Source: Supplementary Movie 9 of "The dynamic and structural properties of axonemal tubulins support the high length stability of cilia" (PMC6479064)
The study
The authors purify tubulin from the axonemes (the microtubule cores of cilia) of the green alga Chlamydomonas reinhardtii and watch it assemble into microtubules in a flow channel, without cells. Short stabilised (GMPCPP) seeds made of bovine brain tubulin are fixed to the coverslip, and free tubulin with GTP is added so that extensions can form at the seed ends.

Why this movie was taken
Most of the assays use label-free interference reflection microscopy; this one uses TIRF fluorescence microscopy as a second way of viewing the microtubule ends. The axonemal tubulin is mixed with Alexa 488-labelled bovine brain tubulin (8% final). By the labels described, red should be the TAMRA-labelled seed and green the newly added tubulin; the paper does not state the display colours. Single panel, 28 °C. The printed clock runs from 00:00 to 16:00, taken as min:s, about 5 s per frame. Scale bar 3 µm. The tubulin concentration and which end is plus are not stated for this movie.

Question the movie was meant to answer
How do the extensions at each seed end change in length, shape and brightness over time?

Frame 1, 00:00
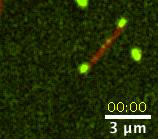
This is microtubule assembly reduced to its essentials: αβ-tubulin dimers, GTP and a template, with no cellular regulators. The GMPCPP seed hydrolyses its nucleotide very slowly, so it stays stable and offers dimers a ready-made lattice at both ends. Elsewhere, GTP-tubulin adds to such ends and hydrolyses its GTP after incorporation. A GTP-rich cap protects the growing tip, and losing it triggers rapid shrinkage; plus ends usually grow faster than minus ends. Here most of the free tubulin should come from axonemes, and the Alexa 488-brain tubulin reports where new subunits collect. The experiment asks whether each end elongates, shrinks or changes form.

At the clock's zero, both ends of the TAMRA seed already carry compact, intense Alexa 488 deposits about 0.6 µm across and roughly 4 µm apart, centre to centre. Tubulin has therefore accumulated at both ends, but neither shows a long extension. The deposits are probably short new lattice or clustered tubulin, and at close to the resolution limit their structure cannot be read. Faint patches along the seed suggest some tubulin on its sides, or signal overlap. The detached bright spot beside the seed is probably a tubulin aggregate, so brightness alone does not prove ordered microtubule growth. Polarity cannot yet be assigned.

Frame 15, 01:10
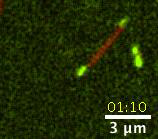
Tubulin at one seed end extends along the seed axis, which favours slow addition of new lattice over a static clump. Its outer edge moves outward by about 0.3 µm in 70 s (roughly 0.25 µm/min), with no sign of abrupt shrinkage. Dimers are probably joining protofilaments only slightly faster than they leave.

The other end behaves differently: its edge advances by at most 0.1 µm, within the resolution limit, while it dims from about 00:35 to a thin, faint streak. Subunit loss, a tapered tip with fewer protofilaments, bleaching or lifting out of the TIRF field could each explain this, and polarity remains open. Patches on the seed wall fade by about 00:35, consistent with weak side binding or bleaching.

The nearby detached spot now looks less like the aggregate I suggested: it lengthens from about 1.0 to 1.5 µm and resolves into two lobes, probably extensions growing from both ends of a very short seed.

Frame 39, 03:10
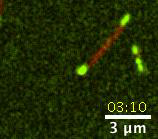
Both ends of the seed are dynamic, losing and regaining tubulin independently. The end that had stayed bright extends to about 1 µm by 01:30 and still holds that length at 02:05, then loses the whole extension by 02:10. If subunits left from the tip, they did so at roughly 10 µm/min or faster, which fits catastrophe after loss of the GTP cap, though breakage is possible. The GMPCPP seed survives and templates renewed assembly: faint tubulin at 02:30 becomes a broad, intense, rounded deposit by 03:10.

The opposite end nearly vanishes at 01:30, recovers by 01:50 and stays bright, so bleaching no longer explains its earlier dimming, and slow net addition was too simple a picture. Faint patches return on the seed wall around 02:45, which also favours weak, reversible side binding there.

On the neighbour, one lobe thins, swells by 02:10 and thins again with little change in length, while faint TAMRA between the lobes supports a short seed. Such width changes probably reflect splayed or curled protofilaments, but movement within the TIRF field could contribute. Polarity remains unclear.

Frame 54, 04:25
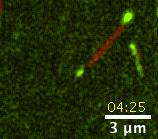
Each end is reshaping the tubulin at its tip without giving up much length, so brightness and length are changing independently. One seed end loses its broad deposit between 03:10 and 03:50, dims to a small patch, then partly recovers by 04:25. Its outer edge hardly retreats, unlike the complete loss I noted earlier. The opposite end does the reverse: it narrows to a bright tip on a faint stalk by 03:50, then swells by 04:10 as its outer edge advances by at most 0.3 µm.

The neighbour shows this best. Its lower lobe gathers into a rounded bulb by 03:50, which disappears between 04:00 and 04:10, leaving a thin streak. Overall length grows from about 1.8 to 2.2 µm.

The bulbs are probably splayed or curled protofilaments, or clustered oligomers, which can detach or straighten while some lattice remains. Faint stalks could be incomplete sheets, though tips moving within the TIRF field could also alter brightness.

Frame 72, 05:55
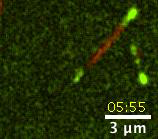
Both ends of the main seed are now lengthening at a similar slow pace, while tubulin at their tips keeps redistributing. One end keeps its bulb, which moves about 0.3 µm outward and leaves a fainter stalk behind it, so lattice has probably extended beneath the bulb at roughly 0.2-0.25 µm/min. The other end fills into a bright rod by 04:55, then fades to a thin, uneven streak by 05:55 although its tip stays advanced. Tubulin mass is again lost without matching shortening.

The neighbour's lower extension almost disappears by 04:55, and only a faint trace approaches its old tip at 05:10. A compact bulb stands there 5 s later, at 05:15, and grows larger and brighter by 05:55. Regrowing about 1 µm in that step would need about 12 µm/min, so a thin, partial lattice probably persisted near the detection limit. Its tip may have gathered curled protofilaments or captured oligomers; return into the TIRF field is an alternative. Neither model establishes polarity.

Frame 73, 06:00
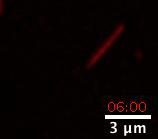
The extensions cannot be followed at this moment, and their disappearance is not depolymerisation. The Alexa 488 signal goes missing at every tip at once, along with the diffuse background that includes free tubulin, and even the printed clock loses its share of that display channel. Catastrophes at separate ends would not do this, so this is a dropped channel and says nothing about whether tubulin was gained or lost.

The TAMRA signal alone shows that the GMPCPP seed is intact, straight and about 3.5 µm long, as expected for a lattice that barely hydrolyses its nucleotide. Measured from these seed ends, the tips at 05:55 lay roughly 1.1-1.4 µm out, so both ends had built comparable extensions.

The neighbour also keeps a compact TAMRA spot, which strengthens the case for a very short seed. It lies close to the upper lobe, so most of this neighbour's extension was at its lower end. That asymmetry might reflect polarity, but cannot establish it.

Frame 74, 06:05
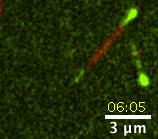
The extensions survived the interval intact, which confirms that 06:00 was a lost Alexa 488 channel. Rebuilding more than 1 µm in 5 s would need growth above 12 µm/min, about fifty times the 0.2-0.25 µm/min estimated here. Free-tubulin background also returns at once.

The seed's two extensions end about 1.2 and 1.4 µm beyond the TAMRA lattice, essentially where they were at 05:55. They have similar lengths but carry very different amounts of tubulin: one is a bright bulb tapering to a stalk at the seed, the other a faint, uneven streak. The faint one probably has fewer protofilaments, although lying higher in the TIRF field would also dim it.

The neighbour still holds its large lower bulb, about 2 µm from its TAMRA spot, joined by a thin, patchy streak that continues faintly past the spot. This supports my idea that a partial lattice links the short seed to a tip that gathers extra tubulin.

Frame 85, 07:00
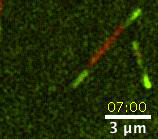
All visible ends keep or slightly extend their reach while tubulin is reorganised, so this interval shows slow net growth without catastrophe. The faint seed extension stays weak until 06:15, then fills into a bright rod nearly 1 µm long by 06:20, with little tip advance. Fresh end-on growth over that distance in 5 s would need about 10 µm/min, some forty times the earlier rate, and the tip was already in place. More likely, a partial lattice gained protofilaments along its side, or the whole extension settled closer to the coverslip. It then dims while its tip creeps outward by about 0.2 µm by 07:00.

The opposite bulb and the neighbour's lower bulb do the reverse, slimming from about 06:40 while their tips gain no more than about 0.1-0.2 µm. The neighbour's upper end brightens meanwhile, so a shared focus change is an insufficient explanation. Splayed protofilaments probably straightened into lattice or shed tubulin; the thinning alone cannot separate these. Polarity remains open, since both seed ends have grown at similar rates so far.

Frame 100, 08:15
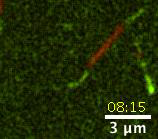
The extensions keep lengthening slowly, and one now shows that its lattice is mechanically unusual. At the seed end that was straight at 07:00, the outer part begins to veer off the axis by 07:10, forms a clear hook by 07:25 and keeps it through 08:15, turning roughly 35-40° within about 1 µm. Complete microtubules are far too stiff for thermal motion to bend them this sharply over this distance. A persistent bend therefore favours an incomplete sheet or a few laterally joined protofilaments, since GDP-tubulin prefers a curved shape. Surface adhesion or a lattice defect could also hold it. Its contour grows by about 0.3 µm even as it dims.

The opposite extension thins to a faint streak without retreating, so tubulin mass again falls without catastrophe. The neighbour's lower bulb advances about 0.45 µm (roughly 0.35 µm/min) and shrinks to a compact head with a bright tail behind it, suggesting that curved protofilaments partly close into lattice while the tip keeps collecting tubulin.

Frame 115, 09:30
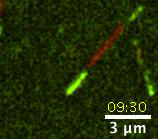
The hooked extension is stiffening into straight, denser lattice, which supports my reading of it as an incomplete sheet. The hook persists at 08:30, relaxes into a smooth arc by 08:40-08:50 and lies in line with the seed by 09:05-09:20, while Alexa 488 tubulin builds up. Its outer half brightens first, and the stalk next to the seed fills only by 09:20-09:30. That order argues against fresh growth from the seed and suggests that protofilaments were added along the sides of existing lattice, perhaps closing a tube. Settling onto the coverslip could add brightness, and release from an adhesion could free the hook. Net contour growth is only about 0.3 µm.

The neighbour's large lower bulb collapses between 08:50 and 09:05 with almost no tip retreat, then partly refills as beads. Its loss as the seed extension brightens makes a field-wide focus change unlikely. The opposite seed end advances by at most 0.2 µm and regains some tubulin.

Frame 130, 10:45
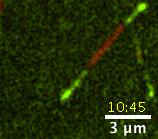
The two seed extensions keep growing slowly while tubulin moves from a dense shaft to a bulbous tip, so this is remodelling without catastrophe. The extension that had straightened into a bright rod at 09:30 loses tubulin along its length by 10:10, yet its tip keeps advancing, about 0.5 µm over the interval (roughly 0.4 µm/min). A bulb then gathers at that tip by 10:20 and persists, leaving a beaded stalk that is faintest beside the seed. The dense rod was therefore not a stably closed tube, as I had suggested; its extra tubulin was probably weakly held side protofilaments or oligomers on a partial lattice.

The opposite tip stays a thin streak until 10:10, gains its own bulb by 10:20 and advances about 0.3 µm. Such near-simultaneous brightening could reflect a focus change, but the stalks and the neighbour do not brighten in step: its upper extension fades after 09:55, while its lower tip hardly moves. Curved protofilaments collecting at the tips remain the likelier cause.

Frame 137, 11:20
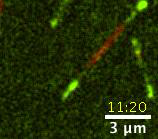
Tubulin keeps accumulating and leaving along the extensions while the trackable tips barely move, so this interval is remodelling with little net growth. On the extension with the beaded stalk, the tip bulb fades as an inner bead, already present at 10:45, grows and dominates by 11:15, about 1 µm behind the tip. Almost no signal remains next to the seed, yet the bright part stays in line with it, so a faint lattice probably still connects them. Tip curling alone, which I favoured before, cannot explain a bulb in the shaft; oligomers or protofilaments attached along an incomplete wall fit better. The opposite tip bulb swells and creeps outward until the field edge cuts it from about 11:10, so its further growth cannot be followed. The neighbour's upper extension refills, its tip advancing by about 0.2 µm.

A filament reaching in from outside the field, where faint traces flickered at 04:05-05:15, swings its bulb-tipped end sideways by about 0.7 µm between 10:50 and 11:20, sharpening as it goes. It probably pivots on a flexible stalk or loose anchor as it nears the coverslip, so height in the TIRF field does affect brightness here.

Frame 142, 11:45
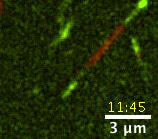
The neighbour's lower extension loses its tubulin abruptly, the first possible catastrophe there. Its bright tip is still in place at 11:40, but by 11:45 at least the outer 1 µm has vanished, leaving only faint traces nearer the short seed. Loss from the tip would require about 13 µm/min or more, which fits fast shrinkage without a GTP cap. Breakage, or a persisting faint lattice like the one I inferred at 04:55, is also possible. The upper extension brightens, so the whole structure has not left the TIRF field.

The filament entering from outside fades until 11:40; then a sharply bent segment about 2 µm long appears nearby. Growth is implausible in 5 s. The flexible filament probably swung into the TIRF field, or a detached piece drifted in, and its bend again suggests incomplete lattice.

The main seed's free tip barely moves, while the field edge cuts the opposite bulb and hides its tip. The inner bead dims while its stalk faintly reappears by 11:40, supporting a continuous thin lattice.

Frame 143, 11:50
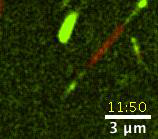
The filament reaching in from outside has suddenly become the densest structure in view. Within 5 s, a saturated rod about 2.3 µm long and up to 0.85 µm wide takes the place of the faint bent segment, and a faint trace near its far end leads toward the field edge. Simple end growth would need more than 25 µm/min. Tubulin probably filled in along an existing thin lattice, or an extension that was already dense dropped into the TIRF field; a drifting aggregate that stuck here cannot be excluded. Brightness alone does not rule out a microtubule. In Supplementary Movie 10 of this study, a seed-bound extension in a fast growth phase becomes just as saturated, about 0.7 µm wide, while lengthening at about 5.5 µm/min. Saturation hides how many protofilaments are present.

The surface-bound extensions do not share this jump. On the main seed, the inner bead dims and its outer tail nearly fades, while the opposite bulb, cut by the field edge, keeps its thin stalk. The neighbour's lower extension stays missing apart from a faint trace near its short seed, so its loss was more than one-frame flicker, though catastrophe and breakage remain indistinguishable.

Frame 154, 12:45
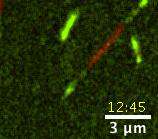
The neighbour's short seed starts a new lower extension after losing the old one, which favours catastrophe followed by fresh assembly over a hidden persisting lattice. By 12:00-12:10 the last trace has receded to about the TAMRA spot. Tubulin builds there by 12:20-12:25, and by 12:45 a bead sits roughly 0.4 µm beyond it. Unlike at 05:25, signal returns next to the seed, not at the old tip about 2 µm away. Breakage close to the seed would also fit. The upper extension more than doubles its signal in the same step, 12:40-12:45, so both ends gained tubulin or the whole neighbour settled closer to the coverslip.

The dense rod stays fixed and dims steadily, its saturated outline narrowing from about 0.85 to 0.5 µm at unchanged length. Bleaching and loss of weakly held tubulin both fit; in Supplementary Movie 10 of this study, a fast-grown extension also fades to about a third within 4 min without retreating.

On the main seed's free extension, the dense bead shifts about 0.3 µm toward a nearly stationary tip. On the other, whose tip the field edge hides, a stalk filled continuously to the seed by 12:20-12:25 is patchy again at 12:45, so tubulin still comes and goes along a persistent thin lattice.

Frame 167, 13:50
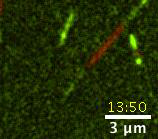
Tubulin is leaving the main seed's extensions and the dense rod faster than their lengths change, while it concentrates on the neighbour. On the main seed's free extension, the bead thins by 12:55 and keeps fading to a faint streak, yet its detectable tip recedes by only about 0.2 µm. Its link to the seed reappears at 13:40, so a thin lattice probably persists as weakly held protofilaments or oligomers leave. The opposite bulb gives way to a patchy streak reaching the field edge; its tip can no longer be followed.

The neighbour's older upper extension stays dense, and its tip advances by about 0.2 µm. Its new lower bead becomes round and intense by 13:20 but advances only about 0.1 µm. This suggests clustered or curled protofilaments rather than lengthening lattice, and its brightening argues against a general focus loss.

The dense rod fades to an uneven line, still about 2.2 µm long. A thin filament that had been loaded with extra tubulin fits this better than a compact aggregate; bleaching versus subunit loss remains unresolved.

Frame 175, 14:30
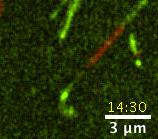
The main seed's free extension gains a strongly curved outer part. Its faint streak stays in line with the seed until 14:15, then a bright bead forms near the old tip by 14:25 with a separate patch about 1.1 µm beyond it. By 14:30 the two join as a hook turning about 90° within roughly 1 µm. Adding about 1.4 µm of contour in 15 s means over 5 µm/min. Such speed is possible: Supplementary Movie 10 of this study shows a fast growth phase of about 5.5 µm/min, far above the slow growth seen here so far. But the far patch appears before the gap fills, so tubulin more likely filled in along a curved lattice too thin to see. Settling into the TIRF field, or a drifting piece sticking to the tip, would also fit. The curvature again favours incomplete lattice with few protofilaments.

The former dense rod brightens by 14:05, shifts and then reaches the field edge, so irreversible bleaching cannot explain its whole history, and it is probably anchored out of view. A second filament reappears beside it, consistent with mobile filaments entering the TIRF field. The neighbour's lower bead barely advances, while its upper extension thins without clear shortening.

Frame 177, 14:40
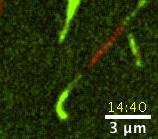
The main seed's hooked extension is flexible: it gains a dense, continuous outer arc and then starts to unbend. By 14:35 the bead and patch have joined into a saturated arc about 1.9 µm long, turning slightly more than 90°. By 14:40 its contour length is about the same, but the tip has swung outward by about 0.4 µm and the curve has opened. Opening without clear lengthening points to mechanical relaxation rather than growth, and weakens rigid adhesion as the cause of the bend. The arc's tubulin roughly doubles in 5 s along a course already outlined, so protofilaments or oligomers probably joined the sides of the curved lattice; settling into the TIRF field or capture of a preformed piece remains possible. The stalk brightens toward the seed, supporting a thin lattice link.

The anchored filament nearby thickens into a saturated wedge as the second filament fades beside it. They may have bundled, but leaving the TIRF field is equally possible. The neighbour's lower bead dims with little tip movement, which argues against a shared focus change.

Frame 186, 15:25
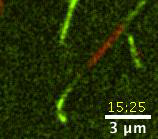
The main seed's curved extension is losing tubulin while keeping its length, and it stays flexible rather than opening steadily. The hook tightens slightly again at 14:50, so the unbending I reported at 14:40 was partly a fluctuation. By 15:10-15:25 the turn has opened to roughly 60-65° and its tip lies about 0.3 µm farther out. Straightening accounts for most of that shift. The dense arc thins unevenly until a faint gap separates two bright parts near the bend at 15:25. Weakly held oligomers or side protofilaments have probably left a thin lattice; severing is possible, but the far part stays in place.

The neighbour's lower bead is gone at 14:50-14:55 and back by 15:00 close to its old site, about 0.7 µm from the TAMRA spot. Regrowth in that 5 s step would need roughly 8 µm/min, so persistent lattice or movement in the TIRF field is likelier. The anchored filament's wedge slims to a line without retreating, showing again that tubulin mass and length change separately.

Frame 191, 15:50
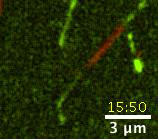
The neighbour's short seed suddenly collects tubulin at its lower end while the other extensions lose it. Its lower bead stays modest until 15:40, saturates by 15:45 and is about 0.6 by 0.9 µm at 15:50. Its outer edge advances at most 0.3 µm, some of which is glare. So much mass with so little length suggests captured oligomers or splayed protofilaments rather than end-on growth of a closed tube. The bead settling closer to the coverslip could add brightness, but other structures dim over the same period, so a shared focus change does not explain it. The upper extension thins and becomes beaded without shortening.

On the main seed, the gap near the bend is bridged by a faint, continuous curve at 15:30, so the severing I considered is unlikely. The tip bead then fades by 15:50, yet the extension keeps its length and bend, consistent with weakly held tubulin leaving a thin, probably incomplete lattice. The opposite extension is patchy again, and the anchored filament fades without retreating.

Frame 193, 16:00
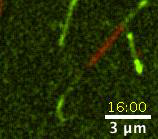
The curved extension on the main seed refills without growing, so this last interval is again remodelling of a persistent lattice. At 15:55 a gap separates its bend from a faint tip patch; by 16:00 a continuous arc spans both, brightest at the bend, with the tip in place. Severing is therefore unlikely. Oligomers or side protofilaments probably rejoined a thin, incomplete lattice, although settling into the TIRF field would look similar.

The neighbour's lower mass slims as its edge moves only about 0.1 µm, near the resolution limit, while its upper extension changes from beads to a more even rod of unchanged length. Its TAMRA spot lies about 0.3 µm beside the line joining the two extensions. It did so at 04:30-05:55 too, but was in line at 07:10-10:45, so the polymer sways sideways past a spot that stays put. Either the short seed is held loosely, or the spot is not its seed; loss and regrowth ending at the spot around 12:00 favour the first.

The main seed's free extension ends with a contour of about 4 µm, its outer part gained in one fast step: slow net elongation otherwise, with tubulin mass fluctuating much faster than length. Polarity remains unresolved.

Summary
Free tubulin, presumably mostly axonemal, assembles on stable GMPCPP seeds, with Alexa 488-brain tubulin reporting where subunits collect. At 00:00 the main seed carries only compact deposits at its two ends. One end loses its whole 1 µm extension within 5 s at 02:05-02:10 and regrows, the clearest candidate catastrophe on this seed. Both ends then lengthen slowly, reaching roughly 2.1 and 2.7 µm beyond the seed by 10:45; the end that restarted averages about 0.25 µm/min, the other about 0.15. Along the way, tubulin repeatedly gathers into bulbs and beads, fills shafts, and leaves again while the tips stay put. One extension bends at 07:10-08:30, straightens by 09:05-09:20, and gains a strongly curved, dense outer part at 14:25-14:40. A filament anchored outside the field turns into a saturated rod between 11:45 and 11:50, then fades. The neighbour loses its lower extension from 11:40-11:45, rebuilds from 12:20 and becomes bulbous by 15:45. Probably a thin, incomplete, flexible lattice persists while loosely held protofilaments or oligomers come and go. The signal loss at 06:00 is a dropped channel, not depolymerisation.

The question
The movie answers partly. Both ends gain length slowly, one somewhat faster than the other after 02:30 (compare 03:10, 05:55, 10:45). Brightness varies much faster than length: shafts dim or bulbs vanish without retreat at 03:50, 08:50-09:05 and 12:55-13:50, and fill within one or two frames at 06:20 and 14:35. Shape alternates between rods, thin streaks, bulbs and curves (08:15, 10:45, 14:40, 16:00). Abrupt loss is rare but possible (02:05-02:10, 11:40-11:45). It does not show what the ends are made of: protofilament number is unresolved, and height in the TIRF field affects brightness. Polarity is unknown; the faster end is also the one that collapsed, which hints at a plus end but cannot prove it. One tip leaves the field from about 11:10. Few seeds are visible, so rates are only estimates.

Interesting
1. *Tubulin mass and length are uncoupled.* Shafts fill or empty within seconds to minutes while tips barely move. Side protofilaments or oligomers may bind weakly to a partial wall. The sudden rod at 11:50 and the arc at 14:35 resemble the fast growth phase in Supplementary Movie 10, where an extension gains 2.3 µm in 25 s and then fades. Confidence is moderate. Simultaneous interference reflection and TIRF imaging, plus cryo-electron tomography of extensions, could count protofilaments and exclude height changes.

2. *Extensions bend sharply, yet can straighten.* The bend near 07:25 relaxes as tubulin fills in by 09:20, which could be an open sheet closing. In the label-free Supplementary Movie 1, faint curved tips likewise turn into straighter, darker polymer, so the bends are not a labelling artefact; brain microtubules in Supplementary Movie 2 look straight. Some tips in Movie 1 invert contrast, probably by lifting off the surface, so height changes are a real alternative here. The later hook opens without a clear link to filling and may be a captured piece. Tracking thermal fluctuations while measuring brightness, then electron microscopy of the same ends, would test closure.

3. *Faint gaps may be real lattice poor in label.* The reporter is brain tubulin, so patchiness could mean uneven mixing with axonemal tubulin rather than missing subunits. This is speculative. Labelling axonemal tubulin in a second colour, with an all-brain control, would separate these.

